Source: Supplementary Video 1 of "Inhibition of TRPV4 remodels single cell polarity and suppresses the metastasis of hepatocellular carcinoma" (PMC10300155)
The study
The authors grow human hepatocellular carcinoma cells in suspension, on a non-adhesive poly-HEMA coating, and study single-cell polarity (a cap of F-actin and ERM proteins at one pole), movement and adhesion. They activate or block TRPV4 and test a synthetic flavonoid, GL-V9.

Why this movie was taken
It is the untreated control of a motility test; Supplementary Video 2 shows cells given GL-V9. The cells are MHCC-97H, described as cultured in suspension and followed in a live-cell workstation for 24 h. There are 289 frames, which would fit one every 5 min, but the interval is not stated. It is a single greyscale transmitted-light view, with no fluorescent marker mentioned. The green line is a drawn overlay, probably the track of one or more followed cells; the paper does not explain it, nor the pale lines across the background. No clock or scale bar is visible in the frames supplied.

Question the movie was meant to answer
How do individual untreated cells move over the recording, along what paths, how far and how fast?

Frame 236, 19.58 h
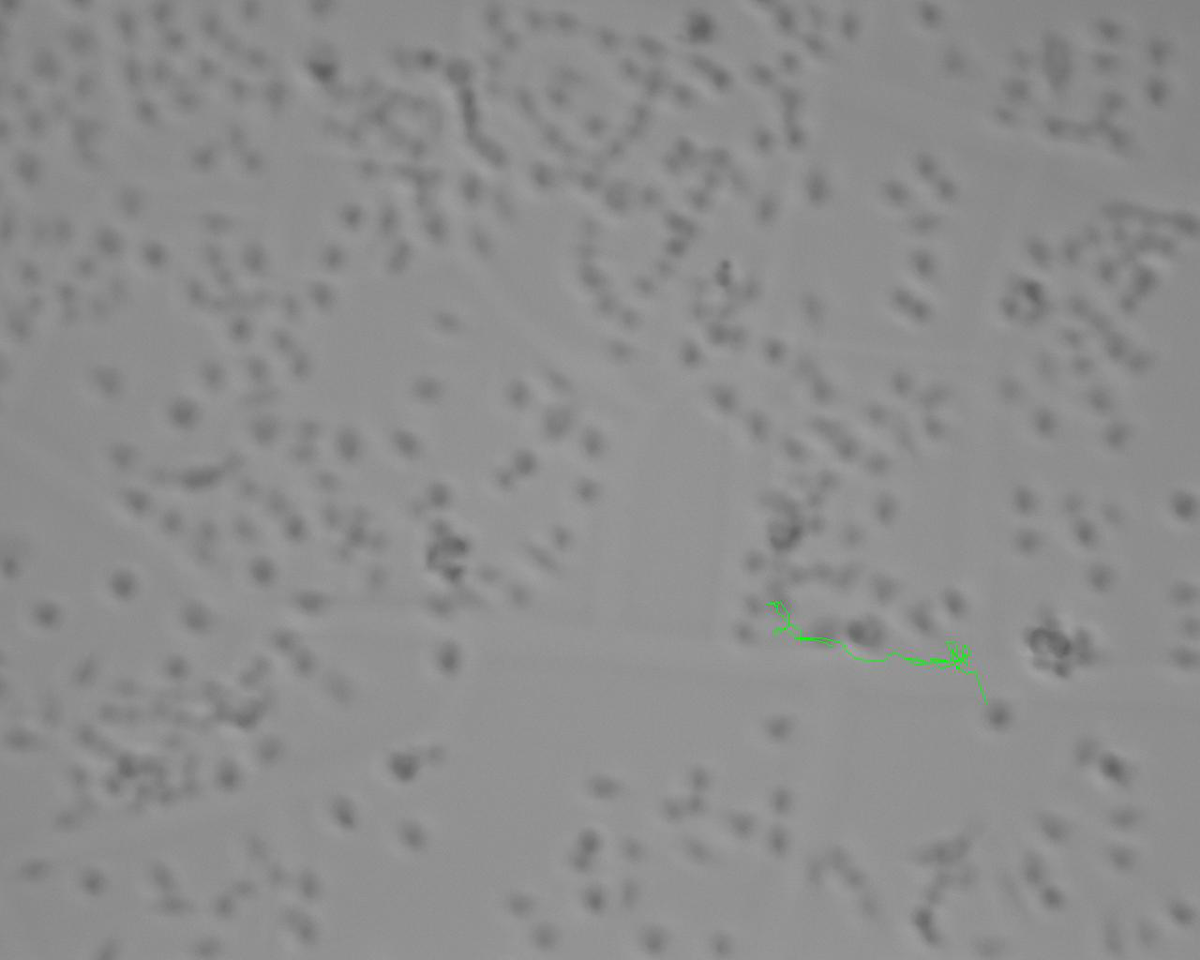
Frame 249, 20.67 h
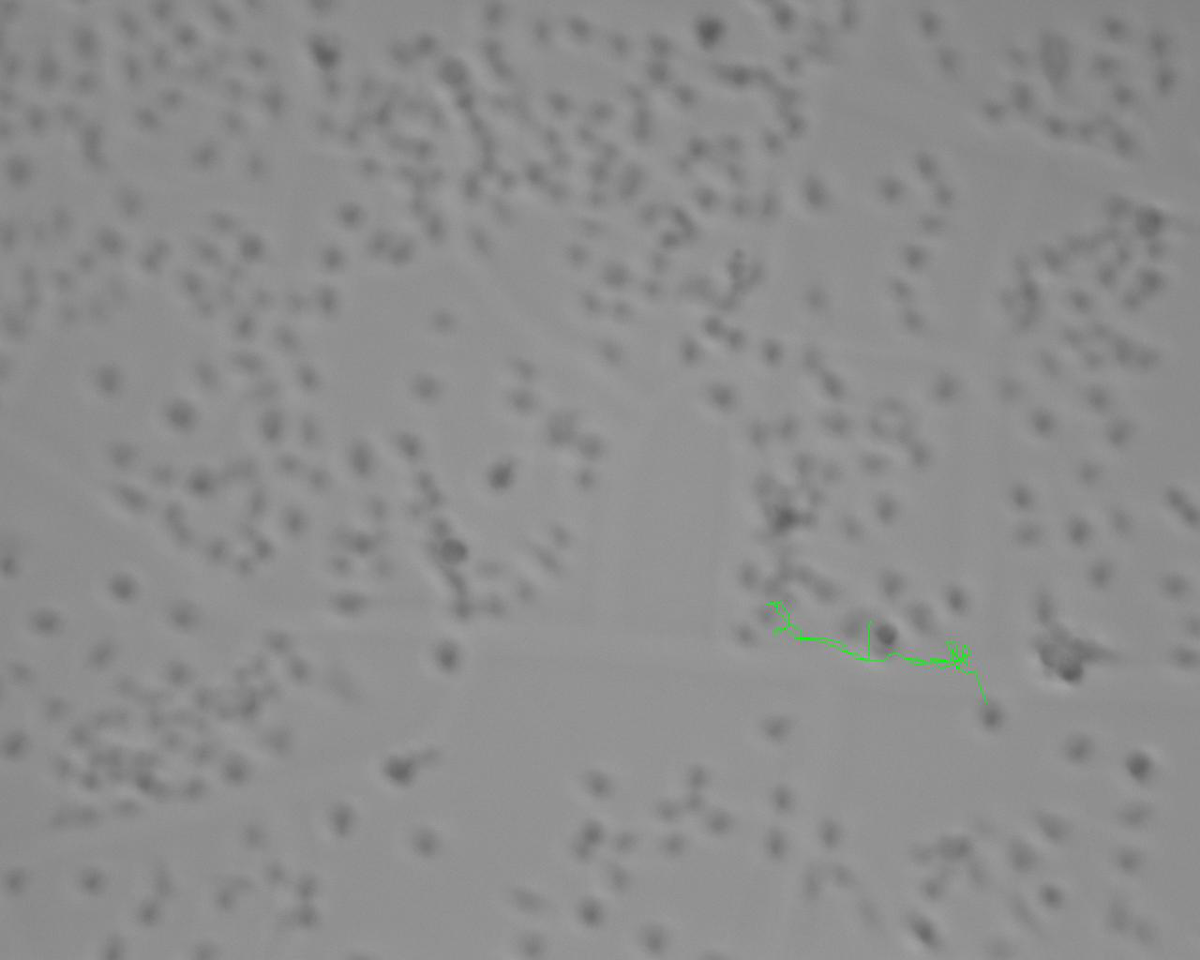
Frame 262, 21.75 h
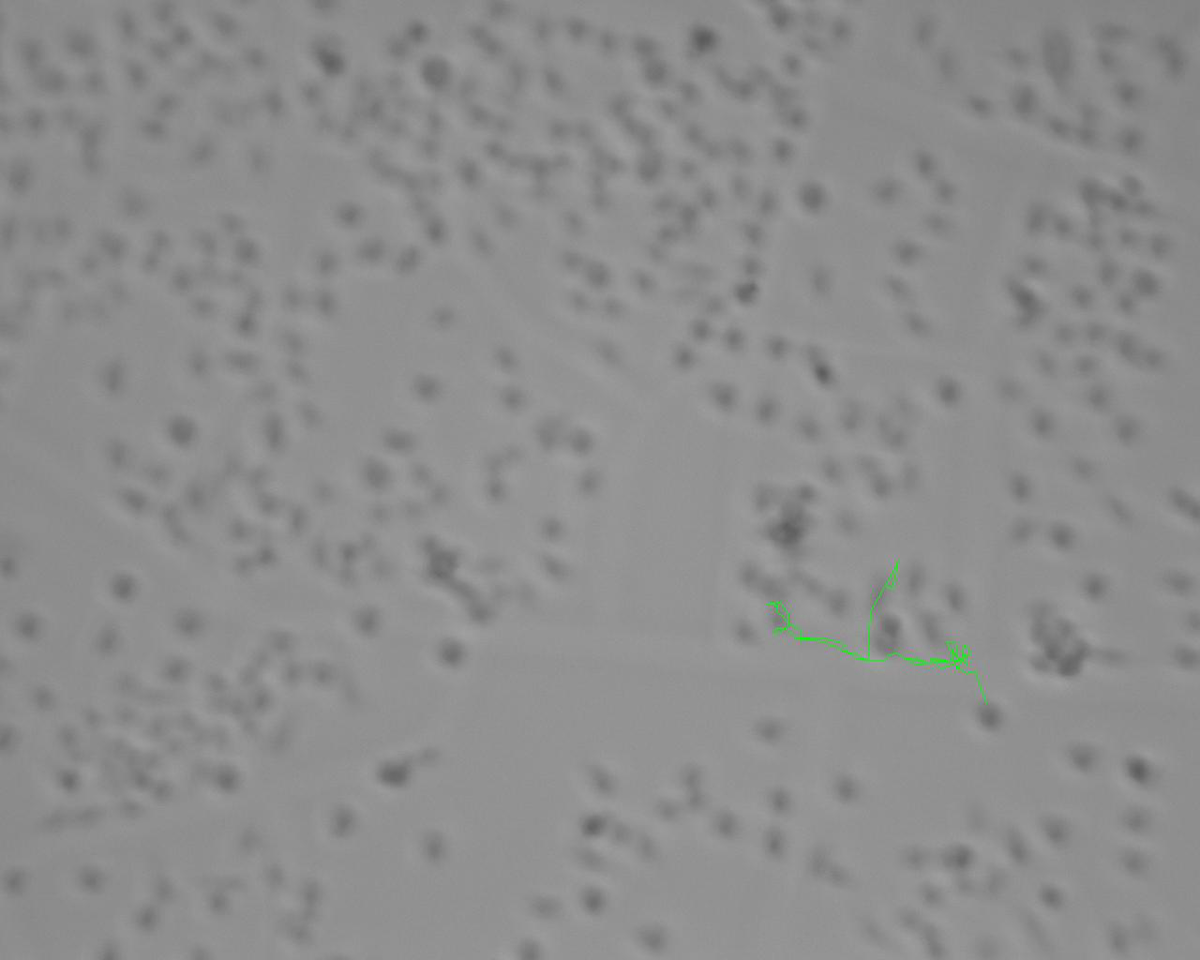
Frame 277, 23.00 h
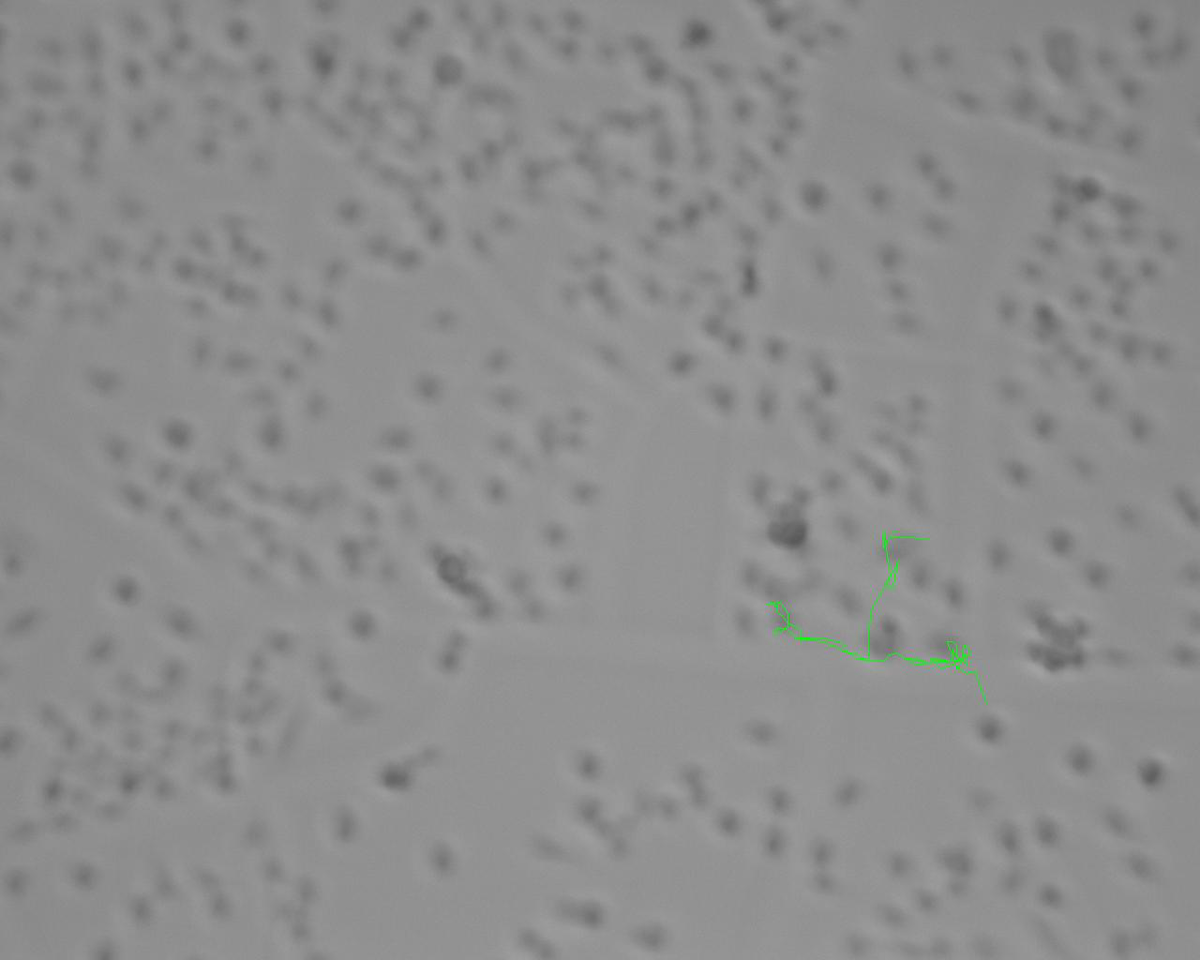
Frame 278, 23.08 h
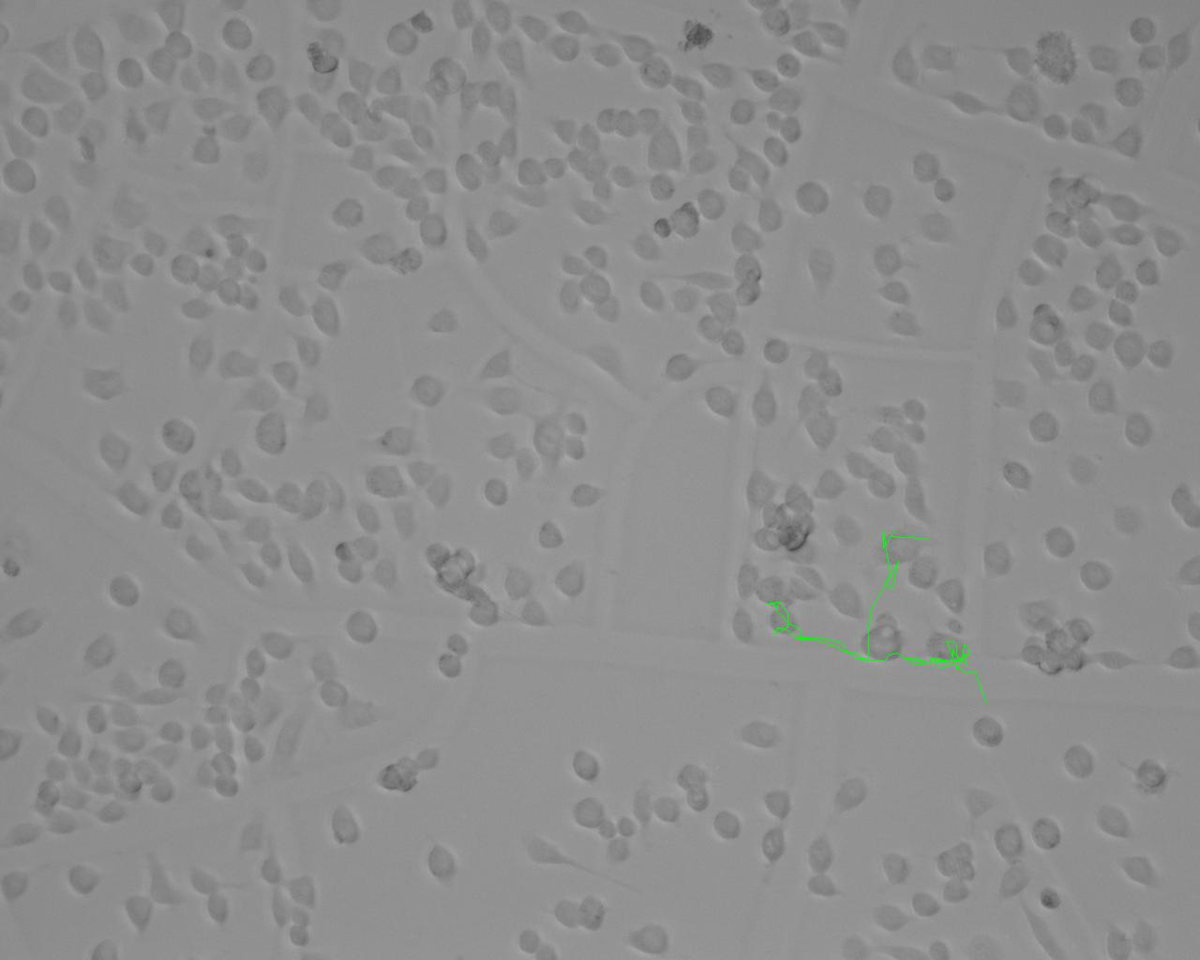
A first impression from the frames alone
Possible cell-in-cell structures (entosis) that persist, unlike earlier stacks. Seen: a small cell slides onto a large round one by about 19.6 h. They stay one dark body for over 4 h, and after refocus at 23.08 h a round outline lies inside a larger one. The long clump's knot closes into a smooth dark-rimmed body by 24.00 h, and an oval profile with an inner ring sits in the branched group. Known: detached epithelial tumour cells can enter neighbours by entosis, driven by Rho and actomyosin. Inference: this persistence differs from stacks that reopen within hours, so some compaction could be engulfment. One cell lying on another in projection is still a strong alternative. If real, it would change how clustering and cell loss are read, and it involves the cortical machinery the study is about.

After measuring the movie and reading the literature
Apparent cell-in-cell bodies are probably overlapping cells
Three late shapes in this liver-cancer cell movie that might be cells inside cells show no proven enclosure: one opens into two overlapping outlines, one still has a cell sticking out of its partner after more than four hours, and one cannot be read.

The first reader suggested that three late bodies could be cells inside cells (entosis). The decisive tests, a membrane marker and side views, do not exist for this movie. What can be asked is whether any inner outline is wholly enclosed. In none of the three is that shown: one opens, one stays partly outside, one cannot be read.

The main case is the pair at the foot of the tracked branch. A small cell touches a larger one by frames 212-216, moves onto it at 236-248, and is still there at the end, so the long persistence is real. Its position changes from left of the partner, to over it, to upper right, as if shifting along its surface. It becomes much darker with stronger edges, consistent with stacking but not proof of height. Once focus returns, part of the small cell lies 9.5-12.5 px beyond the partner's edge in 12 of 12 frames. Complete engulfment is therefore excluded for this pair.

Three measurements go against simple stacking. The protrusion is constant for 55 minutes, so the small cell is not leaving. Contact outlasts the one earlier pair followed. The overlap contains a bright round spot, moving almost with the cap, that could be a vacuole; the earlier pair had a dark overlap lens. Partial, stalled invasion therefore remains possible, at about 10%.

The oval in the right-hand group is clearer: its inner ring becomes two partly overlapping outlines at 288-289. The clump's knot is a dark granular body from a multi-cell pile, in which no inner cell can be resolved.

The same movie offers a control. At frame 72 one cell almost covers another, with only a rim showing; by 96-100 they are two touching cells. Lasting dark bodies are not distinctive either: 15 of 118 rough tracks last at least three hours, and one is two side-by-side cells when sharp. An inner cell can also leave after true entosis, so separation is supportive, not conclusive.

The GL-V9 movie showed no clear case in sampled frames, with different optics. The paper uses these movies for distance and speed only. Its Fig. 2A shows a nucleus pushed aside in a cell without a visible inner cell, so the suggested crescent-nucleus check would not be enough.

Entosis in detached liver cancer cells is already published. Cause and any TRPV4 link are untested here; nothing new is established.

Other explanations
1. Complete entosis, foot pair: under 2%. Against: cap outside in 12 of 12 sharp frames.
2. Partial or stalled entosis, foot pair: about 10%. For: long contact, constant protrusion, a bright spot that could be a vacuole inside the host edge. Against: relocation around the host, no progress in 55 min, and MCF7 engulfment takes 30-60 min (another cell line).
3. Firm adhesion of a small cell or fragment to the host's side, without height or entry: not separable from stacking here; included in the 85%.
4. Knot as dead or compacted pile: favoured. For: dark and granular like other debris. Against: no death marker.
5. Defocus: explains merged dark bodies before frame 278, not the overlap in sharp frames.

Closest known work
Nearest: PMC10787830 (opened, passages). Entosis in Hep3B, Huh7, Huh6 and HepG2: 1-3% adherent, 6-14% after detachment; the Rnd3-silencing form is RhoA/ROCK-dependent. Same: liver cancer, detachment. Differs: confocal membrane and nuclear criteria; MHCC-97H not in the passages read. Left as new here: nothing established.
PMC5624876 (opened, passages): entosis stages with vacuole and crescent nucleus in A431 and MCF7; 4 of 13 inner cells exited, so later separation alone does not exclude entosis.
PMC10190626 (opened, passages): Orai1 Ca2+ entry drives entosis in MCF7; TRP function during entosis stated as unknown.
PMC4091095 (opened, passages): polyHEMA entosis with blebbing and ezrin at the invading cell's rear; not resolvable here.
PMC5505699 (abstract only): mitosis-driven entosis.

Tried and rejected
Ellipse/circle fit of the fraction of the small cell outside the host: unstable (0.17-1.00), replaced by the line profile. First focus test lost the pair under the green overlay, replaced by a check. Host-left-edge tracking failed twice: saturated at 845 and locked onto the static overlay; host motion therefore comes from silhouette boxes. Silhouettes in blurred frames 236-262 merge with neighbours and are not used. Dark-body tracks may hop. No pixel size, so no micrometres.

